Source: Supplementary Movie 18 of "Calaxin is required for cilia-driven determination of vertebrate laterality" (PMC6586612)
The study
Calaxin (gene efcab1) is a calcium-binding protein associated with the outer dynein arms of cilia and flagella. The authors knock it out in mice and, by CRISPR/Cas9, in zebrafish, and examine cilia, flagella and left-right body asymmetry.

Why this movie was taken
Kupffer's vesicle is the ciliated organ whose fluid flow helps set the left-right axis in zebrafish. By file order and text, this movie shows Kupffer's vesicle in an efcab1-/- embryo; companion movies show wild type and a mutant injected with efcab1 mRNA. Embryos were selected at 12 hpf, dechorionated, embedded in agarose and filmed live in bright field with a high-speed camera at 1000 frames per second (methods). There is no fluorescent marker: contrast is grey only. One square panel sits between black margins; there is no clock or label. The white scale bar's length is not given, and the playback rate is not stated. The paper does not identify the dark round spot at upper right.

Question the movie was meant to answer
How do Kupffer's vesicle cilia move in an embryo without Efcab1?

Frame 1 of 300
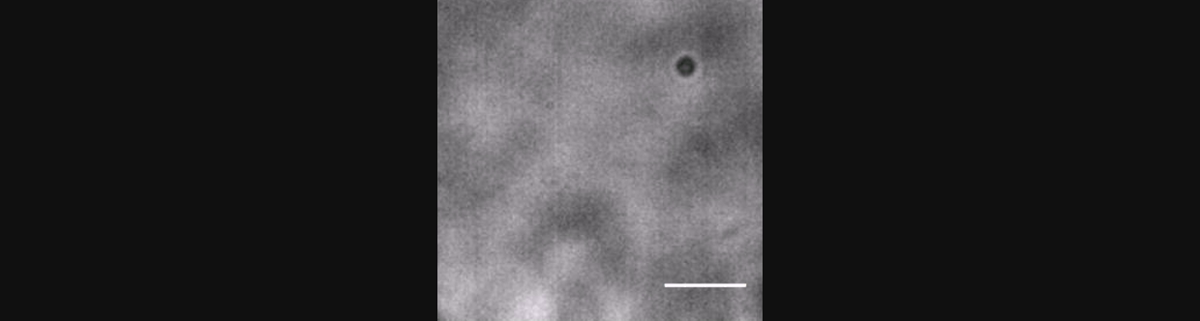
Kupffer's vesicle is a small fluid-filled sac near the tail end of the zebrafish embryo, lined by epithelial cells that usually each project one cilium, most of them motile, into the lumen. In normal embryos, known from other work, these cilia rotate at tens of beats per second [PMC5383854]. Because they are tilted and crowded toward the anterior dorsal side, their rotation drives a circulating flow that is faster anteriorly [PMC4980428]. Lining cells sense this asymmetry, and genes such as southpaw then become active on the left. Outer dynein arms, motors that slide neighbouring microtubule doublets, largely set the beat rate, and Efcab1 (calaxin) is a calcium-binding protein associated with those arms. The mutant therefore tests whether cilia still beat, and with what rhythm and path, without it.

At this instant the efcab1-/- tissue shows mostly broad, soft light and dark patches, probably out-of-focus cells. One short faint mark is probably part of a cilium; the rest of it, and any others, may be out of focus, since a cilium is only about 0.2 µm thick and gives little bright-field contrast. Neither beating nor paralysis can be judged from one frame. The haloed round spot is probably dirt in the light path, because it and its pattern of smaller rings also appear in movies of other embryos; it cannot report flow.

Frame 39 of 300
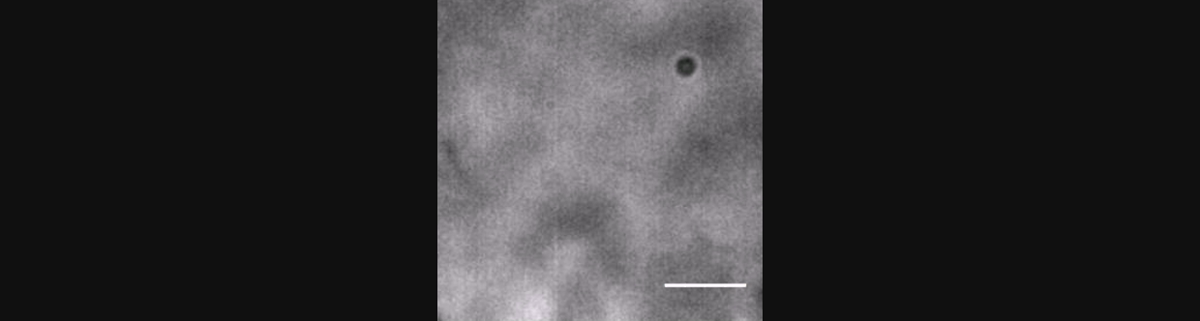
At least two cilia in this mutant vesicle are beating, so losing Efcab1 has not paralysed them all. The first, hardly visible at the start, appears lying flat, foreshortens to a compact mark, tilts out to the opposite side, then swings over the top and back toward its starting side. It pivots about a roughly fixed base, and its path is counterclockwise as displayed. The dot-like phase fits a cilium that tilts through the viewing axis, so rotation is more likely than a flat stroke, though the circuit is not quite closed.

The second cilium behaves differently. Its shaft swings from pointing away from the first cilium to pointing down, then turns back through the same arc until about frame 33, and then starts down again in a strongly curved shape. This is a to-and-fro swing with two changes of direction, not a circuit. Force must come from remaining dyneins, inner arms plus any outer arms still docked; those motors are active here but do not keep the second cilium turning one way. Without a known playback rate, none of this gives a frequency. One incomplete pass cannot show whether the first cilium is regular.

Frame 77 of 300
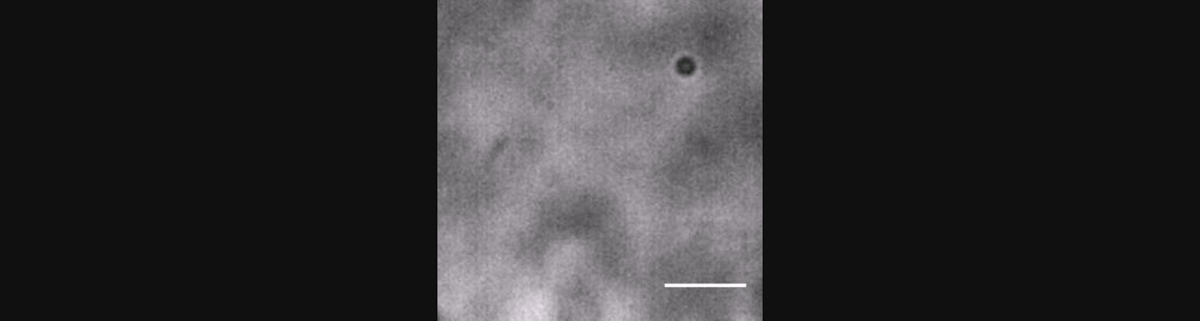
The first mutant cilium is rotating, which makes a flat side-to-side stroke unlikely. Its left-leaning shaft sinks and fades at the edge of the field, becomes a compact dark dot near frames 57-63, then lengthens on the opposite side and rises again. The dot is best read as the cilium seen nearly end-on, aligned with the viewing axis. These positions trace an open, counterclockwise path as displayed, as in the previous pass; the viewing side is unknown, so the anatomical direction is too.

The second cilium swings down, shortens to a dot near frames 51-57, reappears tilted up and away from its neighbour, and then sinks to nearly horizontal. Its extended part moves clockwise as displayed, so over this interval the two cilia turn in opposite senses.

Without Efcab1, then, the remaining dyneins can still activate in sequence around the axoneme, probably producing this three-dimensional bend. That does not establish normal function: a slow or unsteady rotation could still weaken flow. The first cilium covers about three quarters of a turn here, and steadiness cannot be judged from that.

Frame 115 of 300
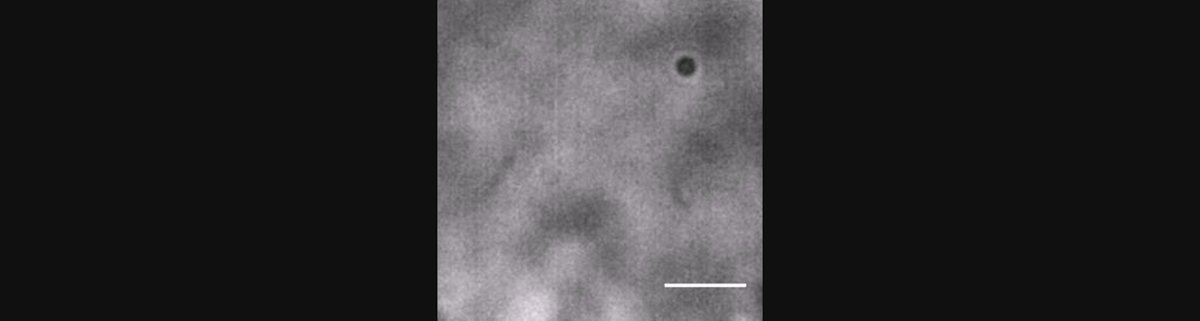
The first mutant cilium stops its counterclockwise sweep and swings back, so without Efcab1 its rotation does not keep one direction. Its shaft rises from the right, passes overhead, shortens, and leans left to about frame 99. Instead of continuing down and around as in the previous pass, it then returns, long and upright, over the top to its right-leaning side by frame 115. A cone seen obliquely would still be traced in the same order every turn, so the viewing angle does not explain this return. The cilium has made an out-and-back swing, not another circuit.

The second cilium also changes sense. It sinks clockwise toward frame 85, shrinks to an end-on dot near frame 91, tilts out again, and from about frame 98 moves counterclockwise over the top, ending as a short hook. The hook suggests active or drag-induced bending.

Neither cilium visibly stalls, so the motors stay active; what fails is the steady circling. Probably the order in which doublets are driven around the axoneme switches or is disturbed, but dynein activity itself is not visible here. Such swings would add little net circulation of fluid, though flow is not visible either.

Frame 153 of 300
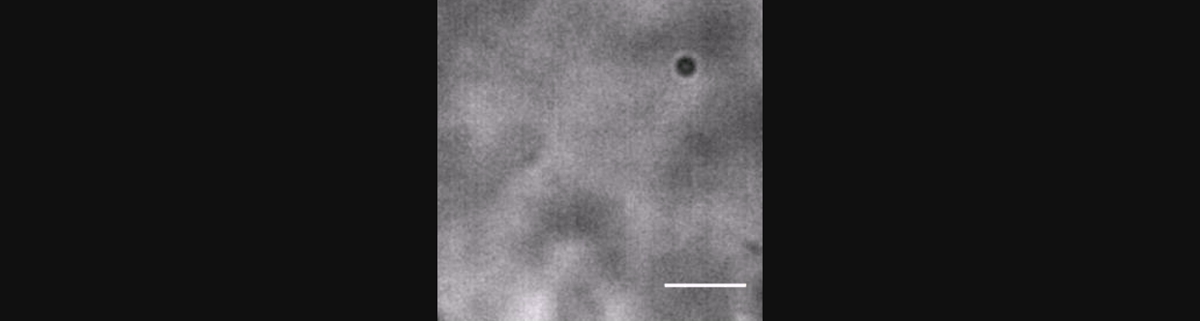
The first mutant cilium makes a narrow to-and-fro excursion instead of the wide turn it made earlier, so its path as well as its direction varies without Efcab1. From a right-leaning shaft it foreshortens to a dot near its base, stays nearly end-on from about frame 122 to 137, then lengthens and tilts back to almost the same right-leaning pose. Its out and back paths lie close together, tracing at most a thin, flattened loop, and it never sweeps over the top. Ending near the starting pose is therefore not a completed full-width rotation.

The second cilium meanwhile turns steadily. It goes from hook to dot, extends down and toward its neighbour, points straight down, and swings out to the far side, where its tip darkens at the field's edge. The pose changes continuously, so this is one cilium, moving counterclockwise as displayed through about half a turn.

At the same moment, then, one cilium is irregular and the other is circling smoothly. That points to differences between the two cilia, or between moments in each, and argues against a single disturbance of the whole embryo. A patchy loss of docked outer arms could produce this, but that is a guess, since the arms are not visible.

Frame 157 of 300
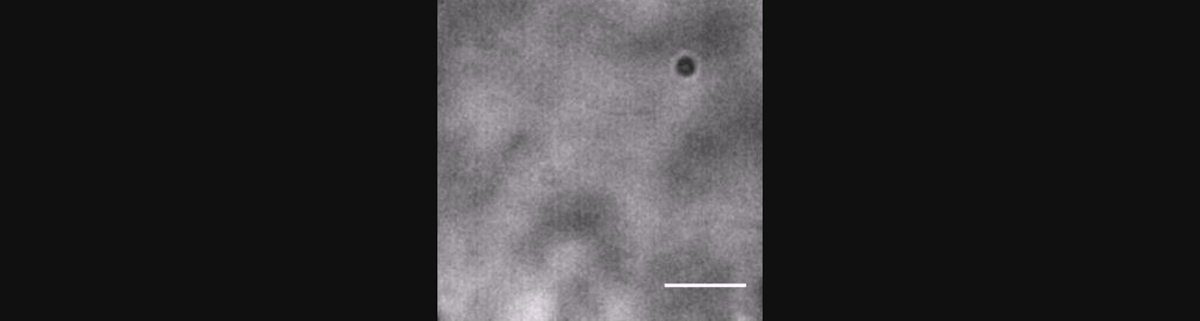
The first mutant cilium rises counterclockwise from its right-leaning pose, so its remaining dyneins drive it toward the top of its path without a visible stall. Its faint profile barely changes at first, then shifts upward and leftward in small steps as more of the shaft comes into focus. The slow start may simply be motion along the viewing axis. The small, continuous steps make it unlikely that whole turns are hidden between frames, so slow or reversed movements seen in this movie are not sampling artefacts of a much faster beat.

The second cilium's tip slides along the field's edge, also counterclockwise, and fades within a few frames. It is the same shaft that swung out there just before, now carried partly out of the field and out of focus, and its steady progress suggests that it is still circling.

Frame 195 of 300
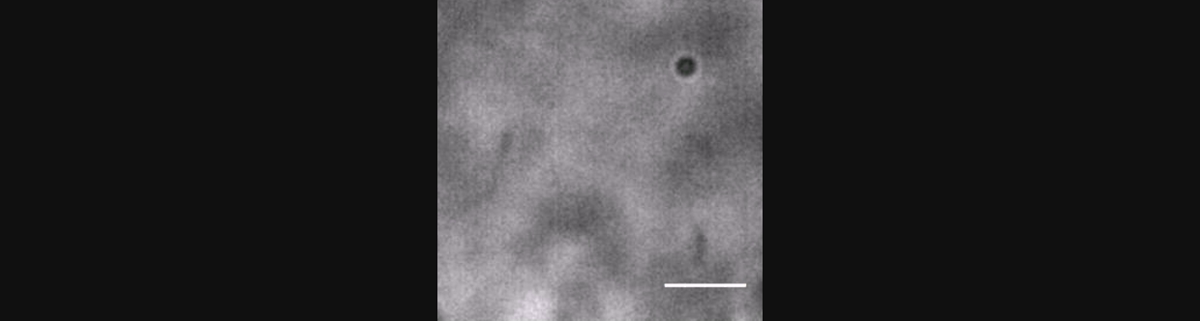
The first mutant cilium again reverses, so the failure to keep circling one way without Efcab1 is repeated. It sweeps counterclockwise over the top, shortens as it falls left, and stays close to end-on, low in its path, from about frame 167 to 181. It then rises along nearly the same line it came down, passes upright, and leans right again. The long end-on phase is the turning point. It contains small down-and-up movement rather than a complete stop, although motion along the viewing axis is hidden. Returning to a similar pose after about 38 frames therefore means a sweep out and back, not a circuit.

The second cilium shows most of a true rotation. It goes from a faint near-horizontal shaft, through upright, to a curved shape leaning toward its neighbour, foreshortens, and lengthens again pointing down. This is counterclockwise as displayed, about 0.7 turn, and it last held a comparable curved pose near frame 117, giving roughly 60 frames per turn. The bend at mid-sweep could be active or caused by fluid drag. So the remaining dyneins can drive a wide circular sweep, but they do so unevenly in time and between cilia.

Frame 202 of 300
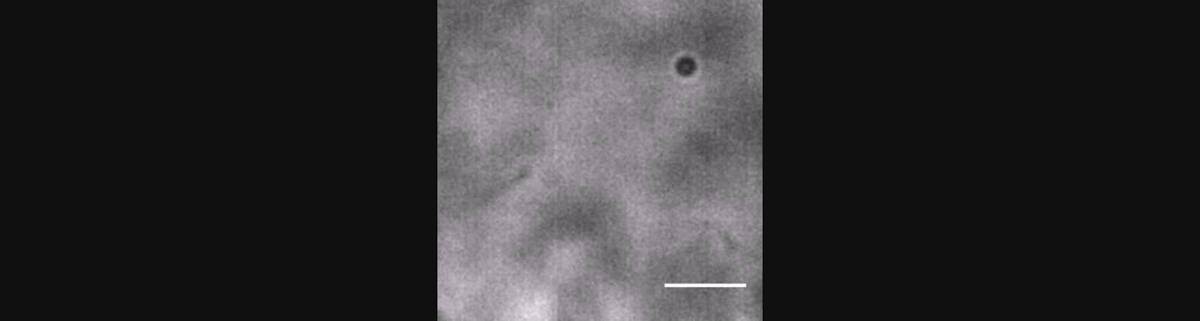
The first mutant cilium is in an uninterrupted active sweep, so its remaining dyneins keep pushing it through the backward part of its motion without Efcab1. The shaft goes from nearly upright to leaning well to the right in small steps, clockwise as displayed. This is the second half of the return swing that followed its long end-on phase, opposite to its earlier full passes over the top. Because the backward sweep is smooth and wide, it is probably driven by motors and is not elastic recoil alone, though the movie cannot separate the two. The shaft is slightly curved at times, which could reflect drag on the tip or a bend travelling along it.

The second cilium moves from pointing down toward the far side, weakens, and becomes a faint hook, continuing its counterclockwise arc and probably tilting out of focus. The two cilia are therefore turning in opposite senses at this moment.

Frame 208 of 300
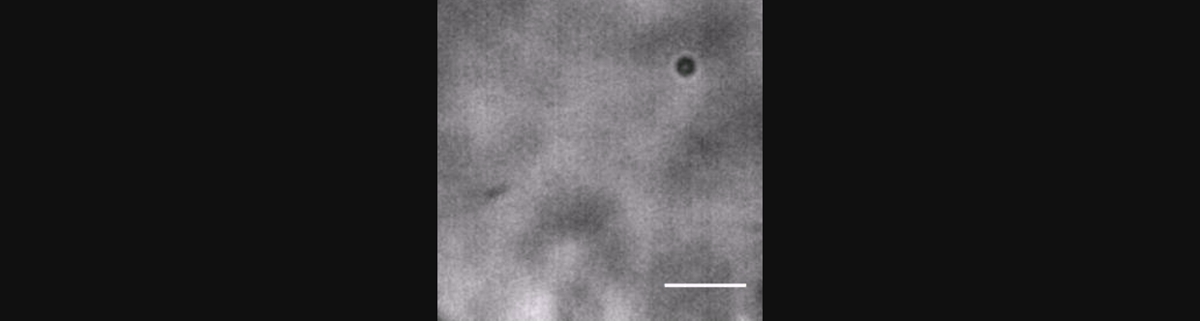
The first mutant cilium passes its far right-leaning position and foreshortens, so its remaining dyneins carry it on through the clockwise return swing without a visible stall. The shaft dips a little further right, then its visible tip draws back toward the base, leaving a short, dark slanted mark. This shortening is best read as tilting toward the viewing axis, with the cilium's true length unchanged. It leaned right in a similar way near frame 153, but it arrived then from a narrow swing and arrives now from above, so the resemblance does not mark one completed cycle.

The second cilium's tip moves up along the field's edge, its shaft becoming nearly horizontal and faint. This repeats the pose seen around frames 153-157, reached by the same route, so it has completed one counterclockwise turn in just over 50 frames. Of the two, it is currently the one that circles steadily; the first has made only back-and-forth sweeps over the same time.

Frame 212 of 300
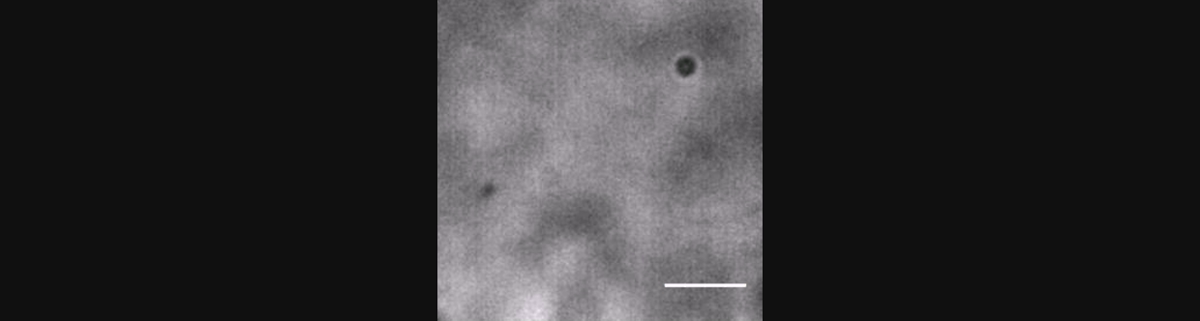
The first mutant cilium reaches an end-on turning point, where its clockwise return swing ends. Its short slanted mark contracts toward the base over two frames into a compact dot, stays nearly end-on for about two more, then starts to lengthen again. Shrinking to a dot means that the line of sight runs almost along the shaft, so the motors are tilting it along the viewing axis even though the dot hardly moves. The dot first drifts left and then steps up and slightly right, back toward the side it came from. Over so few frames this only hints that the cilium is doubling back instead of passing through to the other side.

The second cilium can still be followed as a faint, nearly horizontal shaft reaching the edge of the field, its tip moving slowly upward. It is continuing its counterclockwise turn, mostly out of focus.

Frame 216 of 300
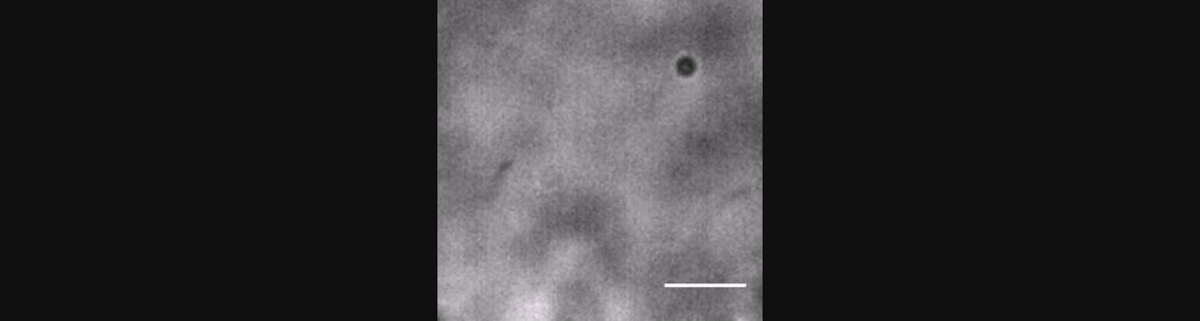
The first mutant cilium doubles back, so its movement changes direction again without Efcab1. From the near end-on pose its dot lengthens into a short slanted shaft whose darkest part moves steadily up and to the right, toward the side it left only a few frames before. It has therefore not carried on through to the opposite side, as a clockwise circuit would require; the displayed sense is now counterclockwise. The steps are fairly even, so the motors show no stall on either side of the turning point. The outer part is sharp while the part toward the base is faint, probably because the shaft runs obliquely through the focal plane.

The second cilium's faint slanted shaft comes back into better focus as it rises from the field's edge, still counterclockwise. The two cilia briefly move in the same sense, after moving in opposite senses during the preceding sweep.

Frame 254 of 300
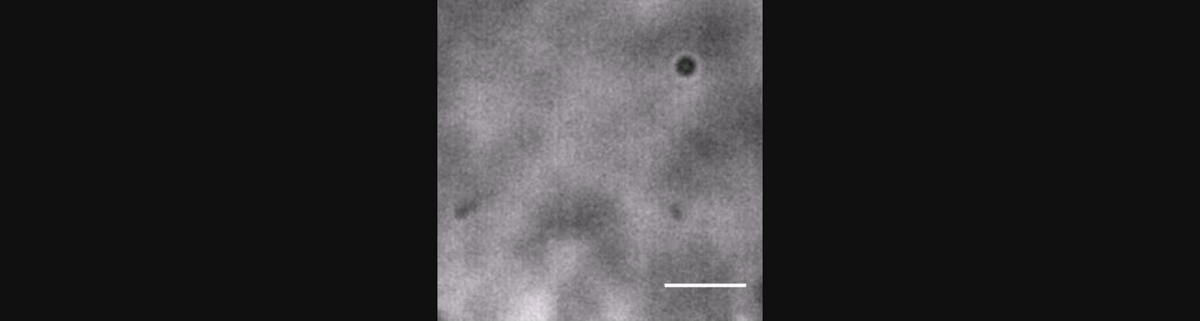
The first mutant cilium makes a wide counterclockwise sweep, so the remaining dyneins can carry its bend through most of a turn without Efcab1. Its tip extends up and right from the base, passes overhead as an upright shaft, leans left, lies almost flat, then dips below the base as a short dark mark. This is the same order as in its earliest passes, and it follows directly on a clockwise return, so both directions are real states of this cilium. About 0.7 of a displayed turn takes 38 frames. The tip seems fastest while falling left, but an obliquely viewed cone could make steady rotation look uneven.

The second cilium now loses its steady circling. It shortens across its base to a dot by about frame 228, but then swings up clockwise to an upright shaft near frame 244, and comes back down to another dot by about frame 255. The two dots, some 27 frames apart, bracket this out-and-back detour and do not mark a full turn. Both cilia can therefore switch between circling and reversing, and they do not switch together here.

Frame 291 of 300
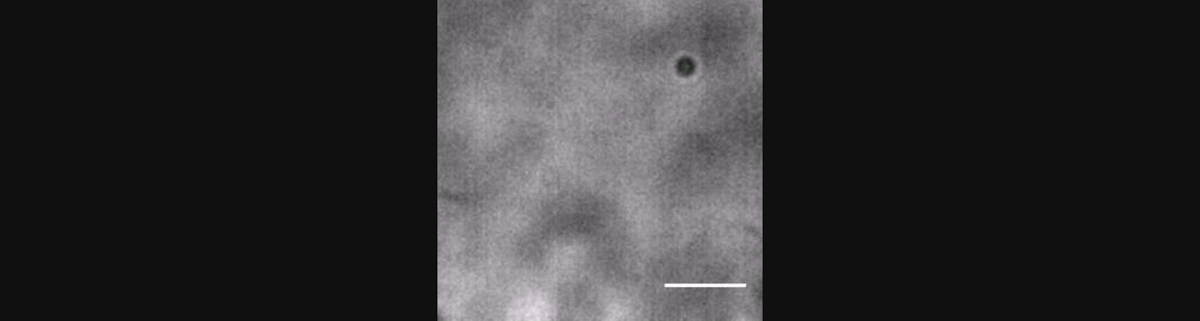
The first mutant cilium almost closes a circuit in 37 frames, so the remaining dyneins still drive wide turns without Efcab1. From below its pivot, its visible part contracts to a near end-on dot, lengthens into a shaft rising to the right, swings overhead and to the left, fades, and returns nearly flat on the left. This continues the counterclockwise path of the previous interval with no reversal, and these poses recur after about 40 frames. While it circles, then, it is fairly steady; its irregularity lies in when it stops circling and turns back.

The second cilium resumes counterclockwise movement after its detour. It goes from a dot to a shaft pointing down and toward its neighbour, then straight down, then out to a mark at the field's edge. Only about half a turn fills the same interval, so it is slower here. For once the two cilia turn in the same sense, but with different phase and rate, which gives no sign that fluid coupling locks them together.

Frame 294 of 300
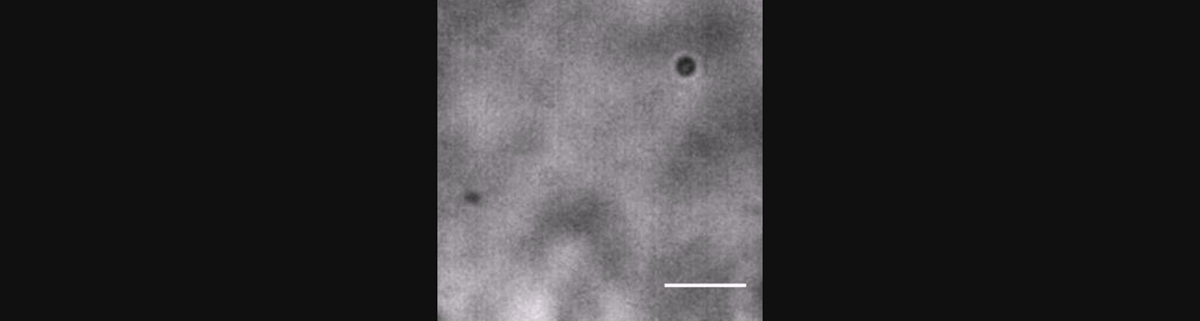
The first mutant cilium swings from its flat, left-leaning pose toward the viewing axis, so the remaining dyneins carry it into the next turn without a visible stall. Its faint mark darkens and contracts over three frames into a compact dot while moving back toward its base, with almost no vertical shift. Both ends of the mark move, the outer one further. The visible piece is therefore probably the in-focus part of a tilting shaft, not a whole cilium shortening toward a fixed base. A similar dot followed the flat pose after frame 254, so this fits the next part of the counterclockwise path with a cycle near 40 frames.

The second cilium's shaft lies nearly horizontal, its tip rising along the field's edge while the rest grows faint. It is still turning counterclockwise and is tilting out of focus.

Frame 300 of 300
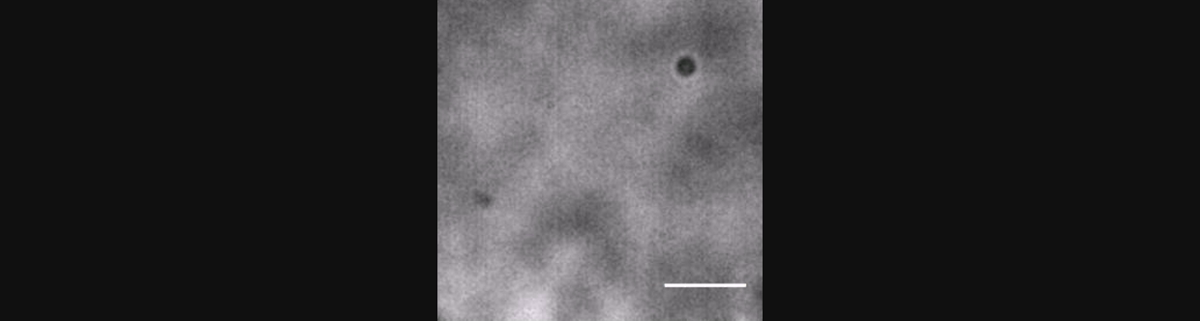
The first mutant cilium passes through its near end-on phase, where its rotation is hardest to see. Its visible part tightens into a dark dot and moves toward its base over about three frames, then nearly stops, fades and lengthens slightly. The fading suggests tilting through focus, but its earlier reversals also began in end-on phases, so the next direction is open. The second cilium remains faintly visible at the field's edge, still rising counterclockwise.

Over the whole movie, both cilia stay active without Efcab1, but neither keeps a regular rotation. Each circles for a while, the first in about 45 frames per turn and the second in about 50-60, then turns back or swings to and fro. In the companion movies taken to be wild type and mRNA rescue, most cilia repeat one path about every 23 frames. Slower and irregular motion is also what later work reports for this mutant [PMC10139691]. No drifting particle was visible, so the effect on flow is untested.

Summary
Kupffer's vesicle is lined by cells that usually each carry one cilium. From other work, dynein-driven rotation of tilted motile cilia circulates fluid, and the flow helps set left and right. Efcab1 associates with outer dynein arms, so this mutant tests how the cilia move without it.

Two cilia move throughout, but neither keeps a steady rotation. The first circles counterclockwise as displayed to about frame 99, then swings back over the top (99-115). It makes a narrow excursion (115-153), sweeps out and back (157-209), and circles again counterclockwise from about frame 211 to the end. The second swings to and fro at the start, moves clockwise to about frame 98, and then turns counterclockwise for about two turns. It makes a clockwise detour (about 230-245) and resumes. There is no long stall. The round spot also appears in movies of other embryos and is probably dirt in the light path.

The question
Efcab1 loss does not paralyse these cilia; it leaves them slow and irregular. Uninterrupted turns take about 45 frames in the first cilium and 50-60 in the second. In the companion movies, which by file order are wild type and mRNA rescue, most cilia repeat one path about every 23 frames; the mutant pair shows no repeating period. If each movie frame is one exposure at 1000 frames per second, that is roughly 43 turns per second against 17-22. Normal vesicles are reported at about 34-42 [PMC5383854], which supports that assumption. The pattern agrees with slower or irregular motion reported for this mutant, whose sperm lose only part of their outer arms [PMC10139691], so remaining outer and inner arms probably supply the force. Two cilia in one embryo cannot give the proportion affected, out-of-focus cilia may be missed, and flow was not seen. Frames 77-115, 157-195 and 216-254 show this best.

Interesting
First, both cilia reverse (first cilium near frames 99, 175 and 211; second near 17, 33, 98, 230 and 245). I am confident of the changing paths, less of the cause. Patchy loss of outer arms might upset the order in which doublets are driven around the axoneme. Imaging outer-arm distribution in the same cilia after filming would test this.

Second, each cilium can circle fairly evenly for one or two turns before it turns back. The defect may therefore lie in keeping the rotating state, as well as in speed. My confidence is moderate. Longer recordings of many cilia, scoring how often each reverses in mutant and rescue, would show whether reversal and slowness are separate.

Third, the two cilia often turn in opposite senses as displayed (frames 39-98, 100-120 and 185-209), so their contributions to flow would probably interfere. That is a guess, because tilt and viewing side are unknown. Tracer beads filmed together with the cilia would test whether net flow falls.

